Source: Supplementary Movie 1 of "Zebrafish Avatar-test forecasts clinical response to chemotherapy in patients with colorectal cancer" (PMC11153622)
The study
The authors inject fluorescently labelled colorectal cancer cells from patients into the perivitelline space of 2-day-old zebrafish embryos, treat the embryos with the patient's chemotherapy, and compare tumor cell death and spread with the patient's clinical course.

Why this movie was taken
To watch human tumor cells and host immune cells live, away from the injection site. Cells from a liver metastasis of a colon cancer patient were injected into Tg(mpeg1:mCherry-F), a macrophage reporter line; the view is the tail region. No drug is mentioned. Single panel, two fluorescence colours, green and magenta. The caption does not say which is which; cell shapes suggest green is macrophages and magenta is dye-labelled tumor cells, but this is unsure, and some magenta may be pigment-cell autofluorescence. The first frame has a transmitted-light overlay; the last shows fluorescence only. The printed clock runs from 0 to about 13 h 12 min; frame interval and fish age at the start are not stated. Scale bar 100 µm.

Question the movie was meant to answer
How do the tumor cells and macrophages in the tail behave over time, and what, if anything, happens between them?

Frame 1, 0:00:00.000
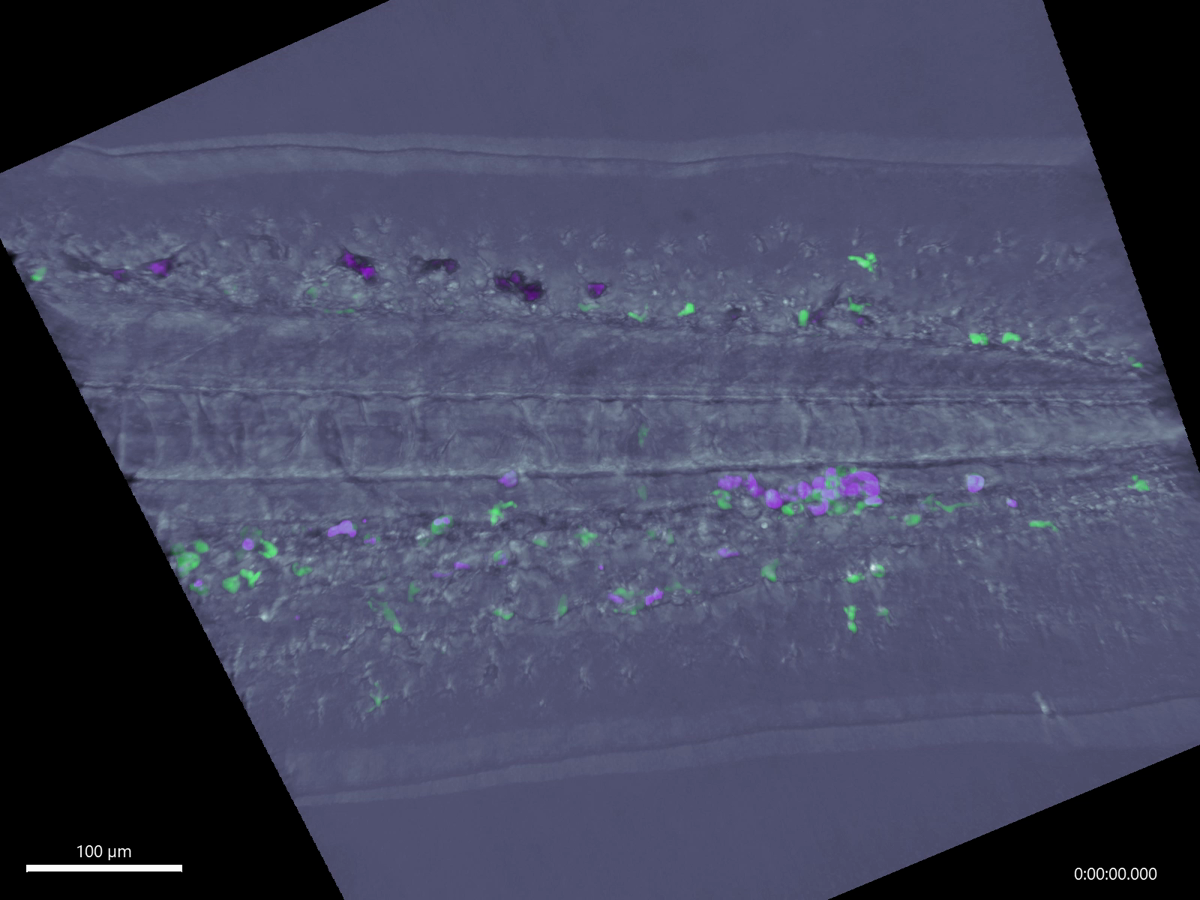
The system is a human tumour graft carried in the tail of a living zebrafish, watched by the host's innate immune cells. Below the notochord run the caudal artery and the caudal vein plexus, whose surrounding blood-forming tissue houses many macrophages. In other zebrafish xenografts, tumour cells leaving the perivitelline space enter the circulation and often lodge here, in narrow, slow-flowing vessels. Adaptive immunity is not yet functional at this age, so macrophages are major responders: they patrol, probe and engulf, but in some settings can aid tumour spread. The movie tests what they do with arrived cells.

At the start, the presumed tumour cells are already far from the injection site. Rounded cells form a cluster about 100 µm long just beneath the notochord, probably trapped in or beside a vessel, with others scattered singly through the plexus. Presumed macrophages are spread through the same tissue, rounded or lobed there and branched in the fin fold, and several touch the cluster. In the close-up, one encloses or overlies dye-like signal, which could be engulfed tumour material or simply overlap in depth. The similar dorsal signal coincides with dark pigment cells, so I would not count it as tumour.

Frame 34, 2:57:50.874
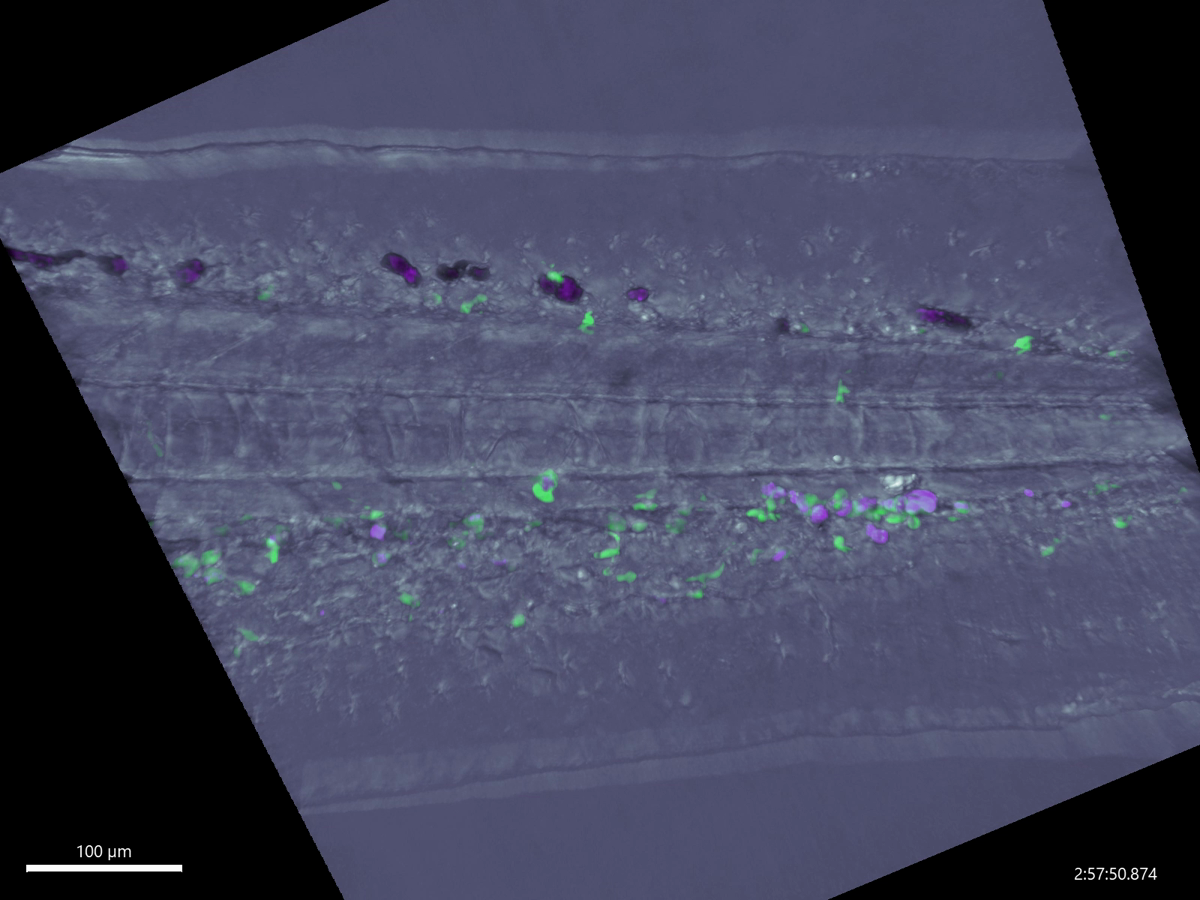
The macrophages are now closing in on individual tumour cells, while most tumour cells stay put. The clearest case is the lone cell under the notochord, anterior to the cluster: a macrophage edges up from the plexus, is against it at 0:59, and its signal rings the cell by 3 h. That sequence fits capture and engulfment, with actin-driven membrane probably wrapping the target, though uptake is not proven in this view.

The isolated cell posterior to the cluster ends differently. A macrophage lies against it from about 1:10; the cell stretches dorsally at 2:14–2:20, and by 2:25 its bulk is gone, leaving a small dye-positive piece at its dorsal tip. The nearby macrophage carries no obvious dye, so flow may have torn the cell loose, although rupture is possible. The second small body beside it was there from the start. At 2:14–2:31 a dye-positive body with a macrophage rim also slides along the cluster's dorsal side and is gone by 2:36.

Macrophages intercalate along the cluster, and one tumour cell is displaced ventrally. The cluster's tailward shift is shared with the surrounding tissue. The refractile granular body appears at 0:16 and moves about 60 µm tailward relative to that tissue, which fits a migrating iridophore better than dying cells.

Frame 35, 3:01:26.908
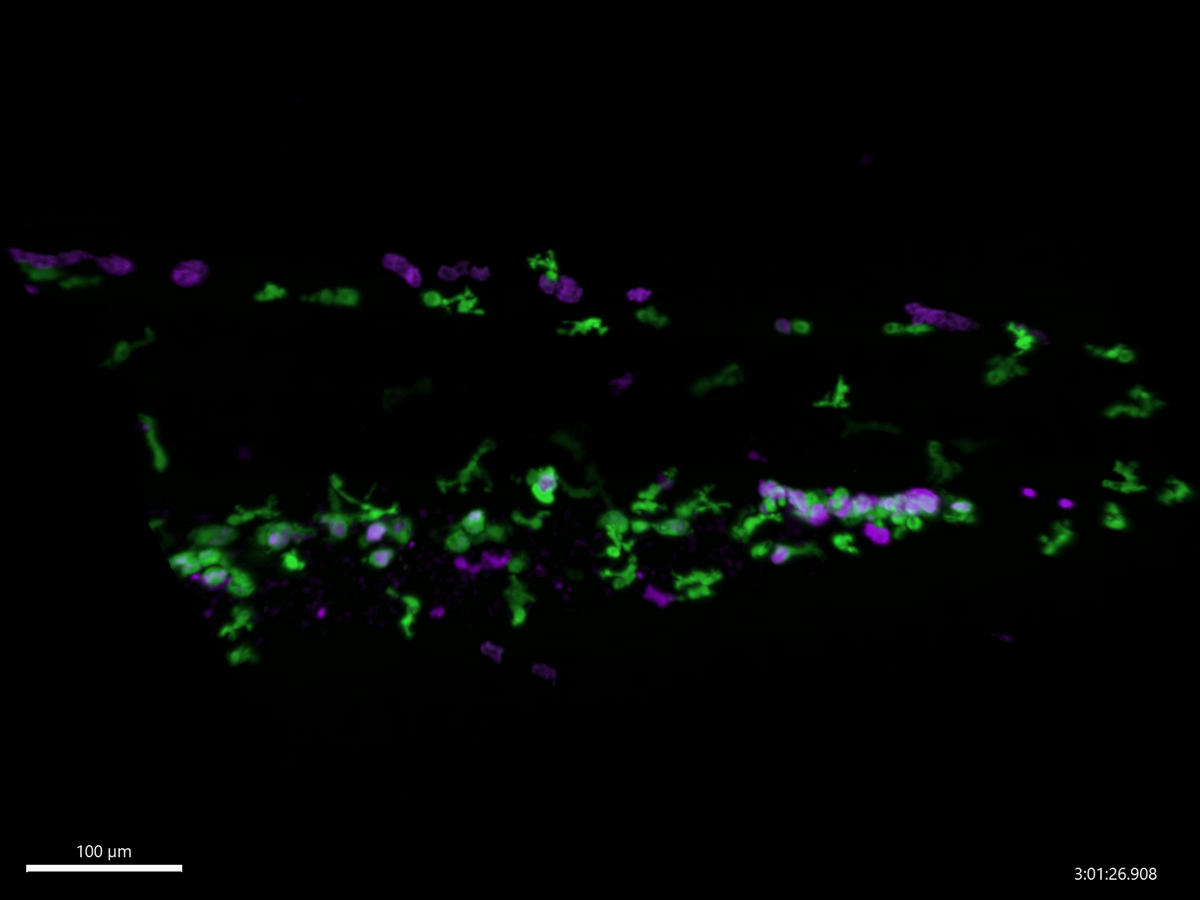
Over these three and a half minutes the macrophages and tumour cells hardly change; the transmitted-light layer is gone and more fluorescence is shown, probably from more depth, so the extra macrophages are revealed rather than newly recruited. They form a dense population in the caudal blood-forming tissue, with thin, branched cells that look like probing patrollers. Others in the anterior plexus are large and rounded, with dye-like signal inside their outlines. That would fit macrophages loaded with ingested tumour material, although overlap in depth can mimic it. The lone cell under the notochord is still ringed around a single compact dye core, which supports stable capture. Below the cluster, another dye-positive core sits at one end of an elongated macrophage.

Macrophages flank or overlie most of the cluster. Fine dye-positive specks across the plexus could be tumour debris, but autofluorescence is possible.

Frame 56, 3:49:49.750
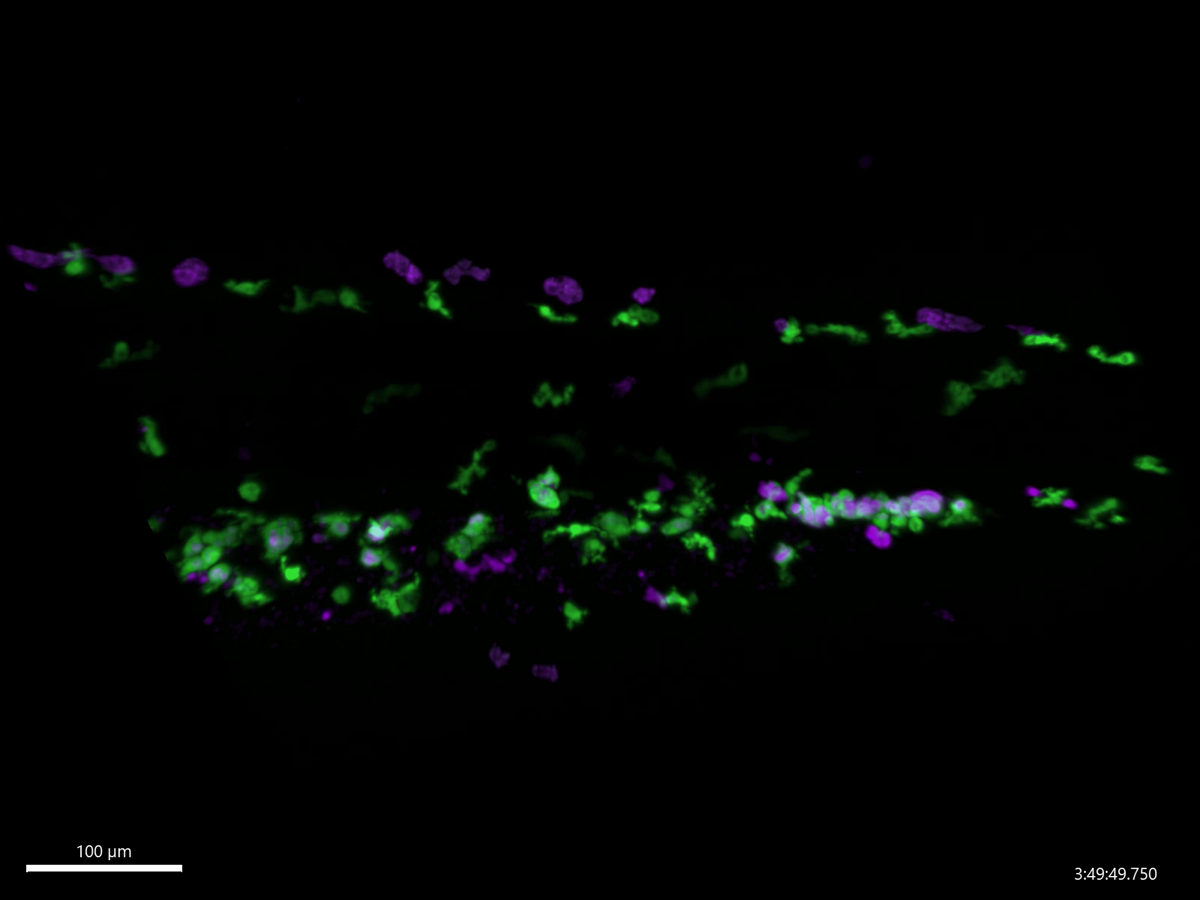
The macrophages now seem split between processing cargo and searching. The lone cell under the notochord is breaking up inside its captors: its dye is one compact core until 3:10, has split in two by 3:19–3:24, and by 3:49 lies partly in a dorsal and partly in a ventral macrophage body. Its total dye hardly changes, so this is fragmentation rather than loss, and it makes engulfment likely. Two macrophages probably share the cell; in zebrafish retina, phagocytes can likewise split a dying cell and pass pieces on (PMC10820749). The large dye-positive macrophages in the anterior plexus barely move for 48 minutes.

Thin, branched macrophages meanwhile keep moving. One leaves the dorsal row and crosses about 40 µm toward the notochord in under half an hour, and another passes over a pigment cell and moves on within minutes. Posterior to the cluster, a macrophage reaches the small dye-positive bodies at about 3:22, and one still lies between them at 3:50, probably probing debris; released "find-me" or "eat-me" signals could hold it there, but none is measured here.

The cluster persists with macrophages along it, and the ventrally displaced tumour cell remains without an obvious ring, so contact has not produced visible large-scale clearance.

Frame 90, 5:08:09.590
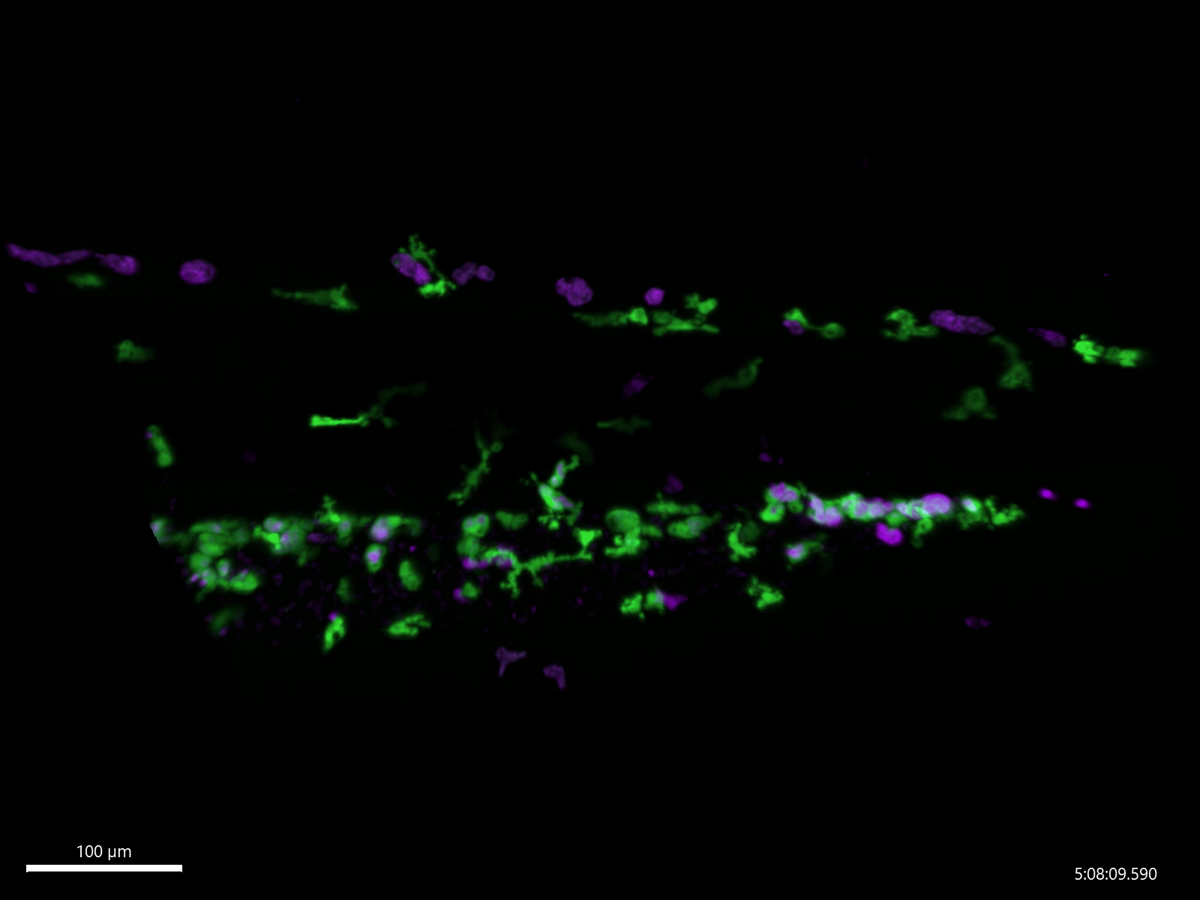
The macrophages are still surveying, but their visits do not reliably end in removal. Posterior to the cluster, the macrophage between the two small dye-positive bodies moves off by 4:10, one returns at about 4:24–4:31, and by 4:54 both bodies sit uncovered and apparently intact, which weakens my suggestion that local signals hold macrophages there. The ventrally displaced tumour cell is also approached at about 4:29, then left without a ring.

By contrast, the lone cell's remains are now shared out. The two macrophage bodies stretch apart and branch by 5:08, and each keeps dye inside its outline, in at least three pieces altogether. Overlap with an intact neighbour would not follow such changes, so internalised and fragmented tumour material is now the best reading.

In mid-plexus, macrophages first cover part of a dye-positive patch. Then, from about 5:03, macrophages posterior to it stretch into a thin chain reaching roughly 70 µm to the patch, a sudden directed move unlike the surrounding patrol.

A macrophage also wraps a dorsal pigment cell, so contact is not tumour-specific. The main cluster persists without visible large-scale loss.

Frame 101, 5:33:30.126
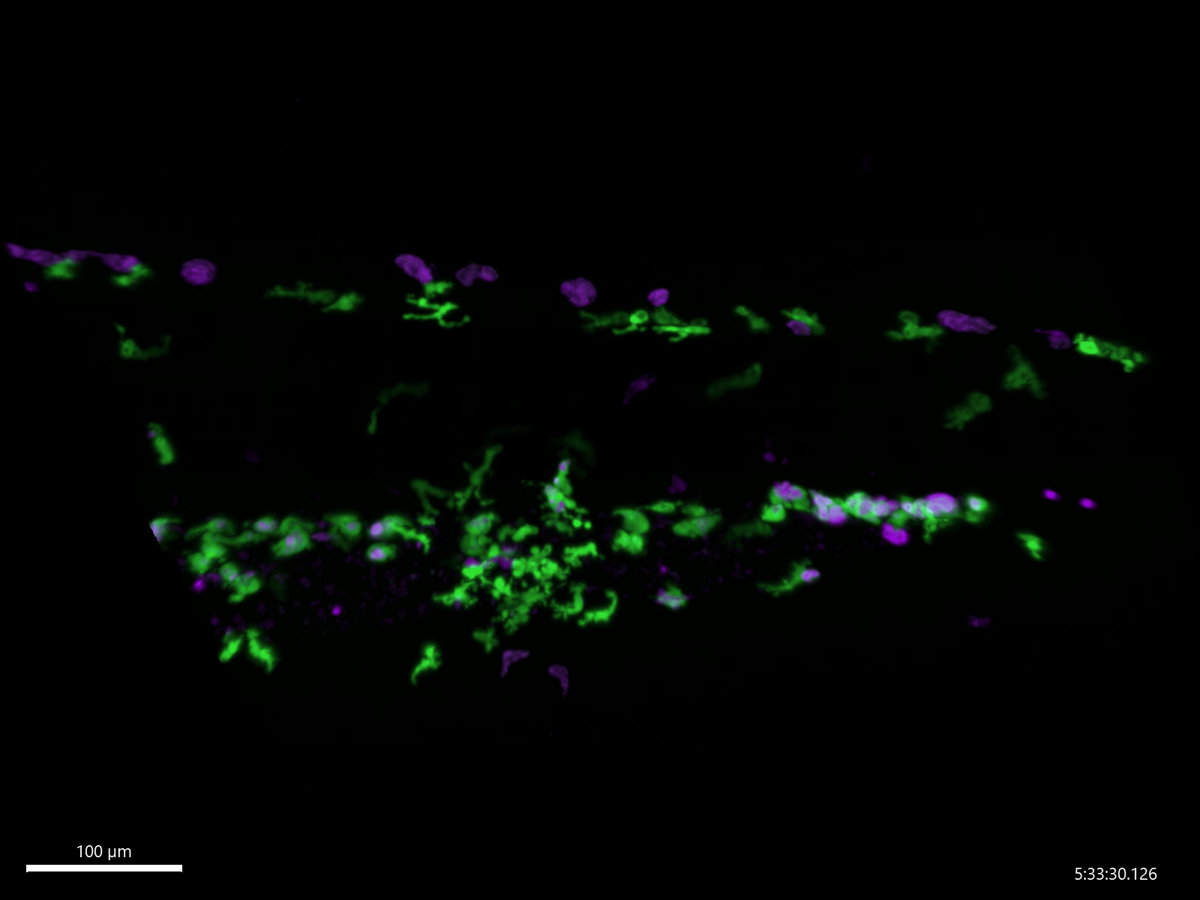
The macrophages are now converging rather than patrolling independently. From about 5:10, branched cells from the surrounding ventral plexus join those already stretched toward the dye-positive patch in mid-plexus, and by 5:33 they form a tangled group about 100 µm long and 60 µm deep beside it. One stretches in from the anterior-ventral side at about 5:20, and another arrives from near a posterior tumour cell. Entry from several directions within 25 minutes suggests a local attractant, probably from a dying cell or damaged tissue and perhaps amplified by early arrivals. The trigger is not visible, and the group lies mainly beside the patch, so tumour death is only one candidate.

The large, dye-positive macrophages in the anterior plexus mostly stay put, but cargo does not stop migration: the macrophage below the main cluster moves about 20 µm tailward by 5:21 and as far back ventrally by 5:33, its dye core going with it. The patch was exposed again at 5:12–5:17, so its earlier covering was not stable uptake. Behind the swarm, another tumour cell's dye now overlaps a macrophage, possibly engulfment. The main cluster is ignored by this recruitment and persists, and the two posterior bodies survive another visit.

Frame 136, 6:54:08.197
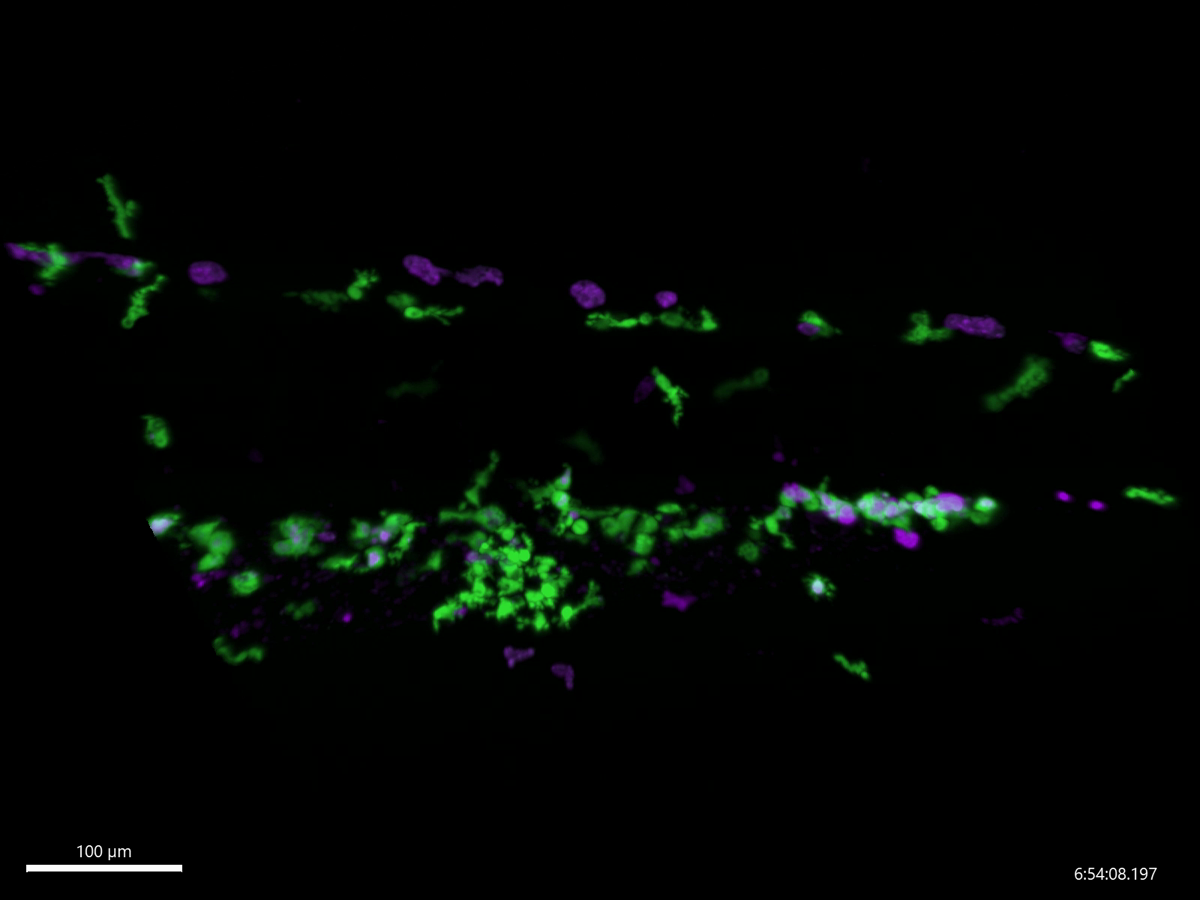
The converging macrophages have become a persistent, packed aggregate. A smaller dense core at 5:42–5:47 gains cells from its margins, including elongated macrophages that flank it at 6:40 and have largely merged by 6:54. Their thin branches give way to rounded lobes, probably as arrivals stop searching, press together and perhaps phagocytose. Lasting over 80 minutes suggests a continuing attractant or mutual adhesion. The dye-positive patch stays at its dorsal-anterior edge, only partly covered, and little dye is visible within the mass, so its target may be unlabelled host tissue.

The lone cell's dye breaks into smaller rounded pieces, and by 6:40 one piece lies apart, ventrally. That fits continued break-up inside macrophages.

Posterior to the swarm, the macrophage with dye at one end shortens around its core at about 6:12, stretches out again by 6:28–6:38, and is compact and spiky at 6:54. The core stays with it throughout, as internalised cargo should. The dye-positive cell nearer the swarm, which I called possibly engulfed, is left bare and angular, so that was transient contact, and it may even be a pigment cell. The main cluster and both posterior bodies persist.

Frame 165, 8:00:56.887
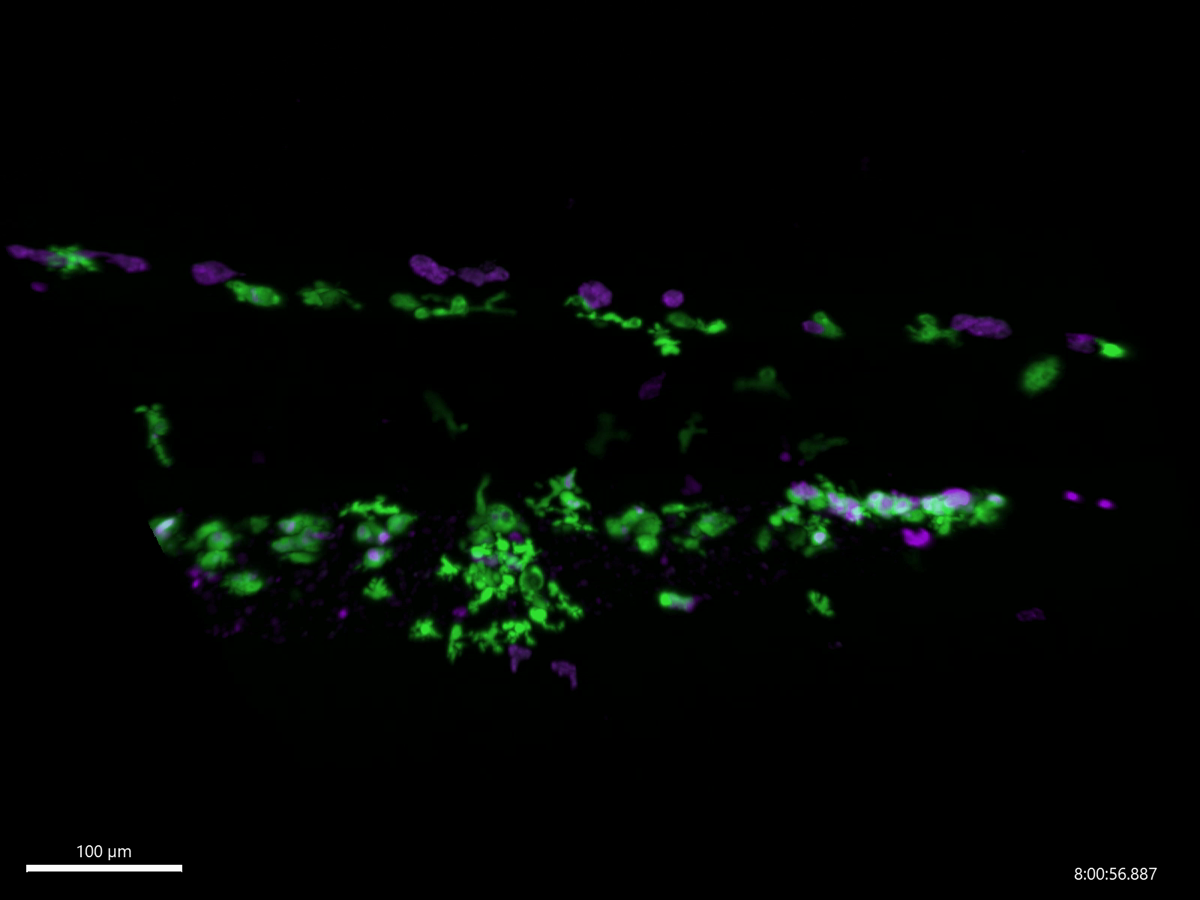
The macrophage aggregate is now loosening. It stays packed and sprouts branches at its margins until about 7:28. Cells then separate from its ventral edge, and by 8:00 several branched macrophages lie outside a smaller core, so the attractant or adhesion holding them is probably weakening. As it loosens, one core macrophage shows a dark, vacuole-like centre from about 7:51, which may be a phagosome holding unlabelled material. The dye-positive patch persists at its dorsal side, so the swarm has not cleared it.

One macrophage appears to leave the swarm's posterior edge at about 7:37, and by 8:00 macrophage signal overlaps the angular dye-positive cell, which earlier survived similar contact.

Tumour-derived dye is now travelling. One piece of the lone cell moves about 35 µm tailward through the plexus by 8:00, over or inside macrophages. Below the main cluster, the dye-carrying macrophage stays put until 7:28, reaches dorsally with its core trailing, then draws the core up about 30 µm to the cluster's underside by 8:00. Dye travelling with its host favours internalised cargo over chance overlap. A dye-free macrophage from the ventral fin then arrives near the vacated site. The cluster and both posterior bodies persist.

